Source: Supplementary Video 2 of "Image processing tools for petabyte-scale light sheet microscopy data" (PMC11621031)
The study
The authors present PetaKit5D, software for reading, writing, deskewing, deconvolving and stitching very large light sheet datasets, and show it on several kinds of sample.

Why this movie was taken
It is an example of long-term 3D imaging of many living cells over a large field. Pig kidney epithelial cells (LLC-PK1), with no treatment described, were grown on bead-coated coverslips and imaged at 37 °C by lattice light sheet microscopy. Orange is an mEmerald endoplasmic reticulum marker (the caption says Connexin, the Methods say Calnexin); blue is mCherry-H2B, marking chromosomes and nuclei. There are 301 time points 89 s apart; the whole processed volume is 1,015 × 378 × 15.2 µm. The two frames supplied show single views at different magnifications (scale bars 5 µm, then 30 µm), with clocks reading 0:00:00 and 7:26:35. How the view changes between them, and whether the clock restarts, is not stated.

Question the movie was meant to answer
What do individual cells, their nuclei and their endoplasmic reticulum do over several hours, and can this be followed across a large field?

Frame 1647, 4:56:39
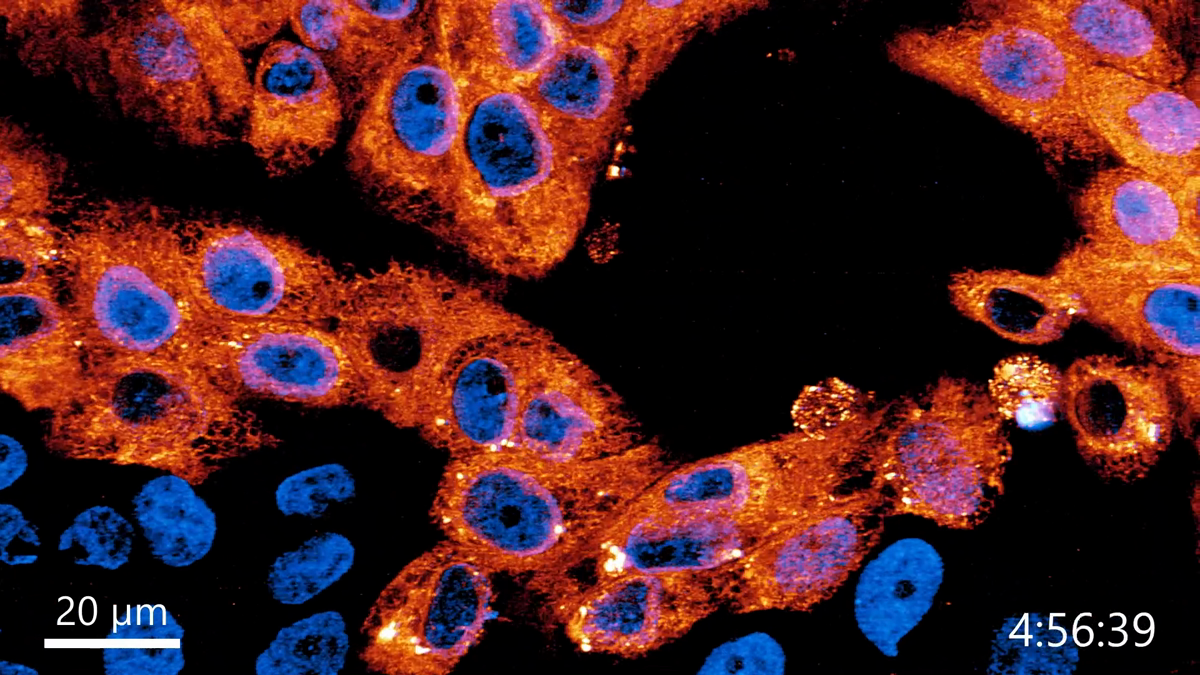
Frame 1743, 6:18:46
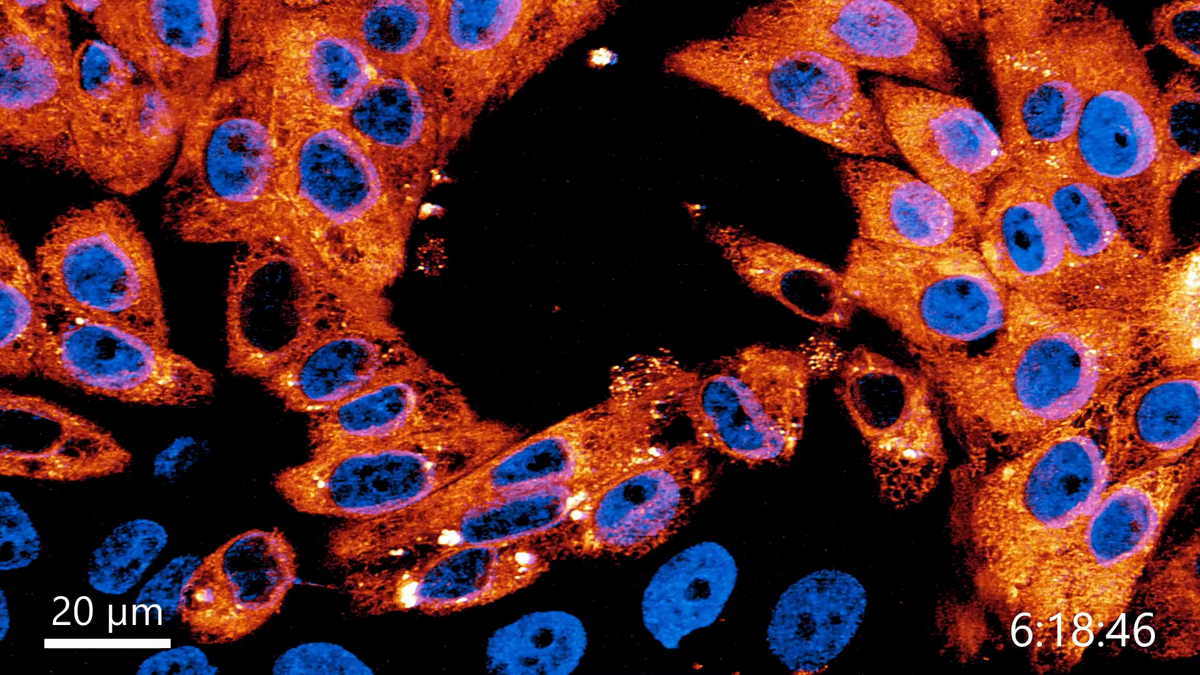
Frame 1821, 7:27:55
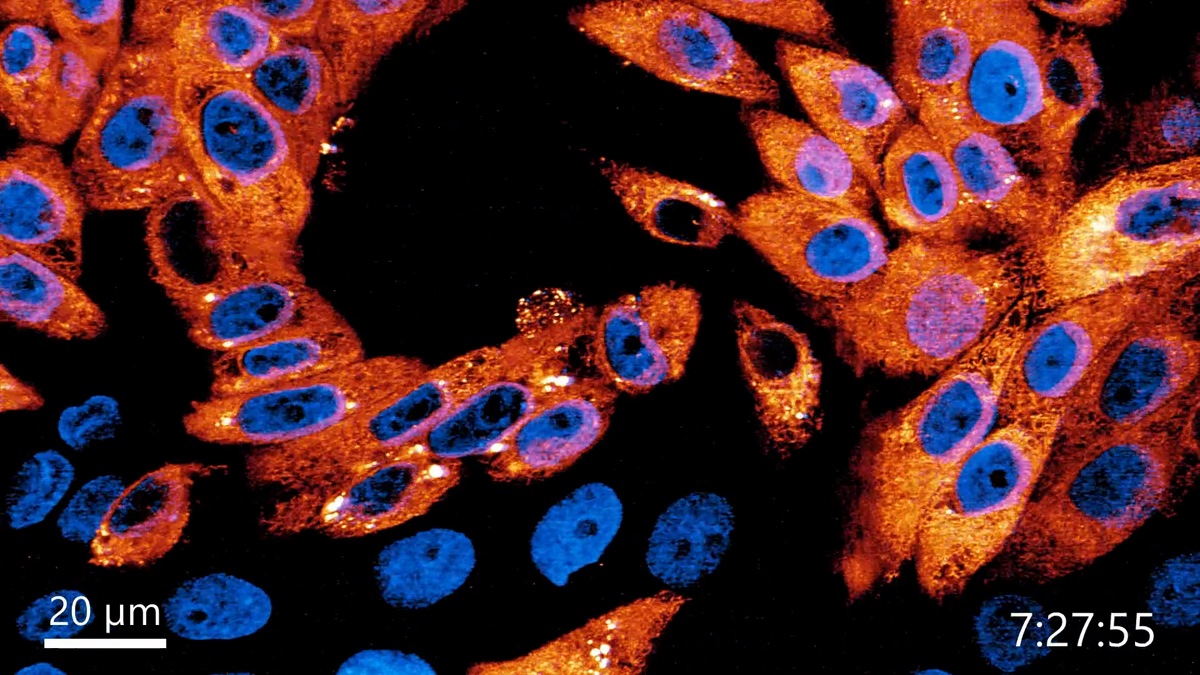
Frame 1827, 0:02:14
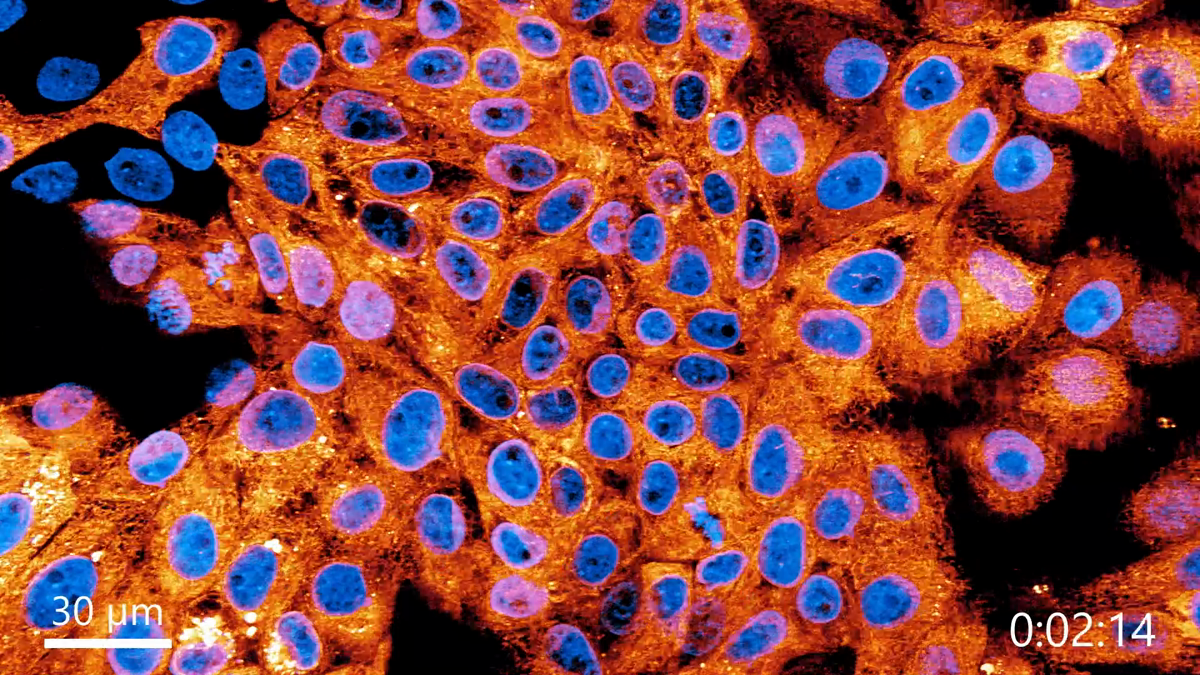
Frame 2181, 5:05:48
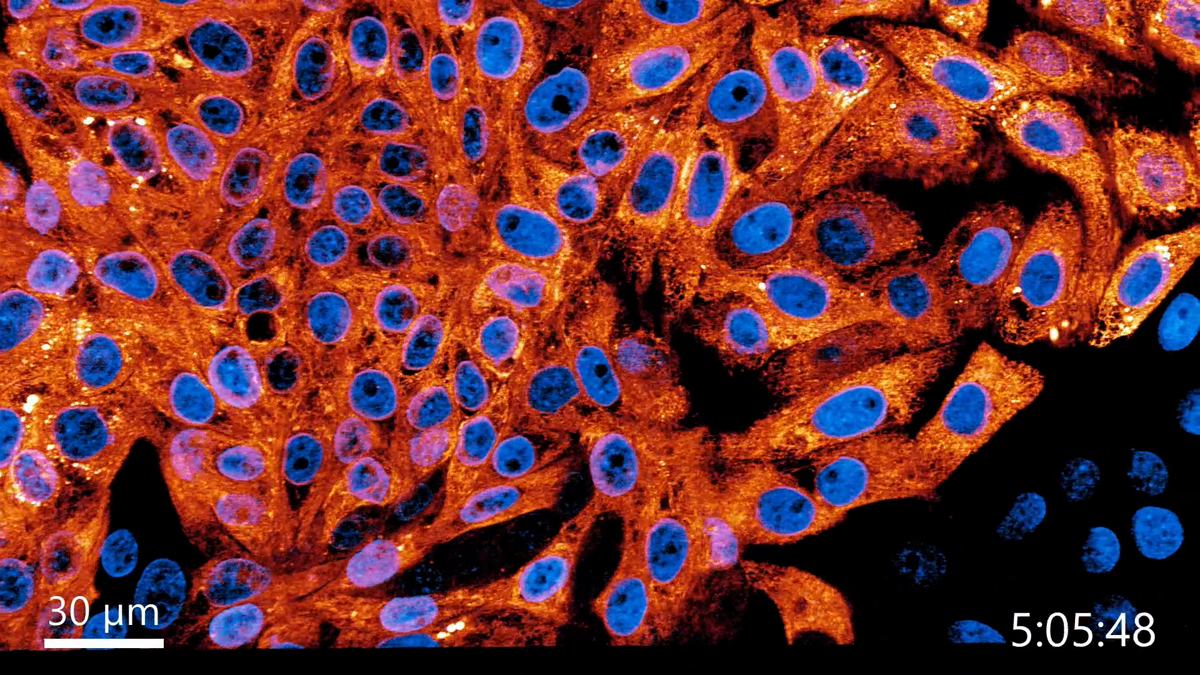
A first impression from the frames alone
Recognised segregation errors all fall after about two hours of imaging. Seen: the clearly abnormal divisions are the tripolar split (2:19), the bridged strip division (about 3:30) and the bridged rosette cell (5:01-5:23). The many earlier divisions followed, including the packed-colony burst at 0:50-1:28, show no recognised error. After about 2:00 roughly three of about nine recorded divisions are abnormal. Established: light can damage DNA and perturb mitosis, and replication stress can cause bridges. Inference: errors may rise with accumulated exposure. The counts are small, single sections miss errors, and a tripolar spindle may reflect extra centrosomes present before imaging.

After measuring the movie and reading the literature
Faulty cell divisions cluster later, but evidence is weak
In three small views of one 7.5-hour film of pig kidney cells, I found clear division errors in 0 of about 15 divisions before two hours and 4 of about 15 after, a difference that chance could produce and whose cause was not tested.

The claim needs a control without light, blind scoring of the whole field and close inspection of every division. None could be done: the source has no such control, only three chosen views are in the movie, and picture output ran out after a check. What follows is one unblinded reading of one recording.

I went through the three replayed regions at one frame per ~13 min and listed about 30 divisions. Clear errors number 0 of about 15 up to two hours and 4 of about 15 later. The four are the three-way split finishing by 2:23, two neighbouring bridged anaphases at 3:30 and 3:43, and a disordered mitosis at about 5 h that leaves joined nuclei. The 3:43 bridge was not in the first report, and its late denominator of nine is too small. For the 3:43 cell, chromatin between the plates was 0.52 of peak against about zero in three clean anaphases; the 3:30 cell kept a faint thread in the next kept frame.

The direction is as stated, but the strength is poor: p = 0.10, with a cut chosen afterwards. Treating the neighbouring bridges as one event and removing the tripolar cell leaves 0/15 against 2/13. An early anaphase at 1:10 also had a link that cleared two kept frames later. The automatic bridge measure failed on most divisions, including the clear error at about 5 h.

The tripolar cell says little about light. It was in prophase at 1:32, and the paper's Fig. 5h follows it from 88 min. Tripolar spindles usually reflect extra centrosomes, which here probably predate imaging (established knowledge plus inference).

Division itself also dwindles: 8, 7, 8, 4, 2, 1, 0 anaphases per hour, none seen after about 5:15. The naive P of 1.4e-4 ignores the moving view, with fewer visible nuclei in two of three regions, and my automatic check did not reproduce the fall. Gaps remain, so confluence alone is not obvious; a chance wave of division is possible.

The nearest paper I opened, PMC10620154, shows that strong 488 nm light prolongs mitosis, more so for cells entering later, but without severe abnormality. In PMC10509460, H2B-RFP cells imaged as controls divided successfully. The source paper reports the three-way split only; I found no discussion of errors over time, and Supplementary Table 5 gives no dose.

Seen: four late errors and few late divisions. Untested: why. I favour background error plus chance (about 65%) over light dose (about 20%).

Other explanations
(a) Accumulated light dose raises errors (about 20%, untested). For: 4 of 4 clear errors are late; no division seen after ~5:15; light is reported to inhibit mitotic entry and to prolong mitosis more in later-entering cells (PMC10620154). Against: no control; no laser power or exposure in Supplementary Table 5; displayed H2B falls modestly and levels off (region B blue median 196 to 182-187; display scaling unknown); that paper saw no severe abnormality even at high dose; H2B-RFP control cells elsewhere divided successfully (PMC10509460).
(b) Detection bias as main cause (about 10%). For: region A zooms in over the first two hours and supplies both bridges. Against: the other two errors are in region C, at a 30 µm bar throughout.
(c) Another culture change or a chance wave of division (about 5% for errors; more plausible for the fall in division). Gaps persist in all three views late on, against simple confluence.

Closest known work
Nearest: PMC10620154 (opened, passages). RPE1 cells, controlled low/high 488 nm dose; high dose prolongs mitosis, more for cells entering mitosis later in imaging; cites inhibition of mitotic entry by 488 nm light. Same: an effect growing with imaging time. Differs: measured timing, not segregation errors, different cells, with control. Left as new here: only an uncontrolled, non-significant late cluster (4 of ~15) and a fall in observed divisions in LLC-PK1 by lattice light sheet. PMC10509460 (opened, passages): SiR-DNA plus light gives bridges while H2B-RFP controls divide successfully; differs by needing the dye. PMC2289843 (not opened, abstract): multipolar mitoses in cancer and non-neoplastic transformed cells. PMC12738901 (not opened, abstract): phototoxicity measured by mitotic timing.

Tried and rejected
Two automatic condensed-chromatin detectors: the first missed visible mitotic figures; the second rose in regions A and C although few or no divisions were seen late, so it was not a valid check of the decline. Automatic bridge ratios were kept only where two plates were plausibly matched or the text rendering agreed; the 0.37 quoted for the 3:30 cell in my earlier draft is withdrawn, as is use of A2 as a clean comparison (its objects may include neighbouring nuclei). Close-up sheets produced no images and support nothing here.

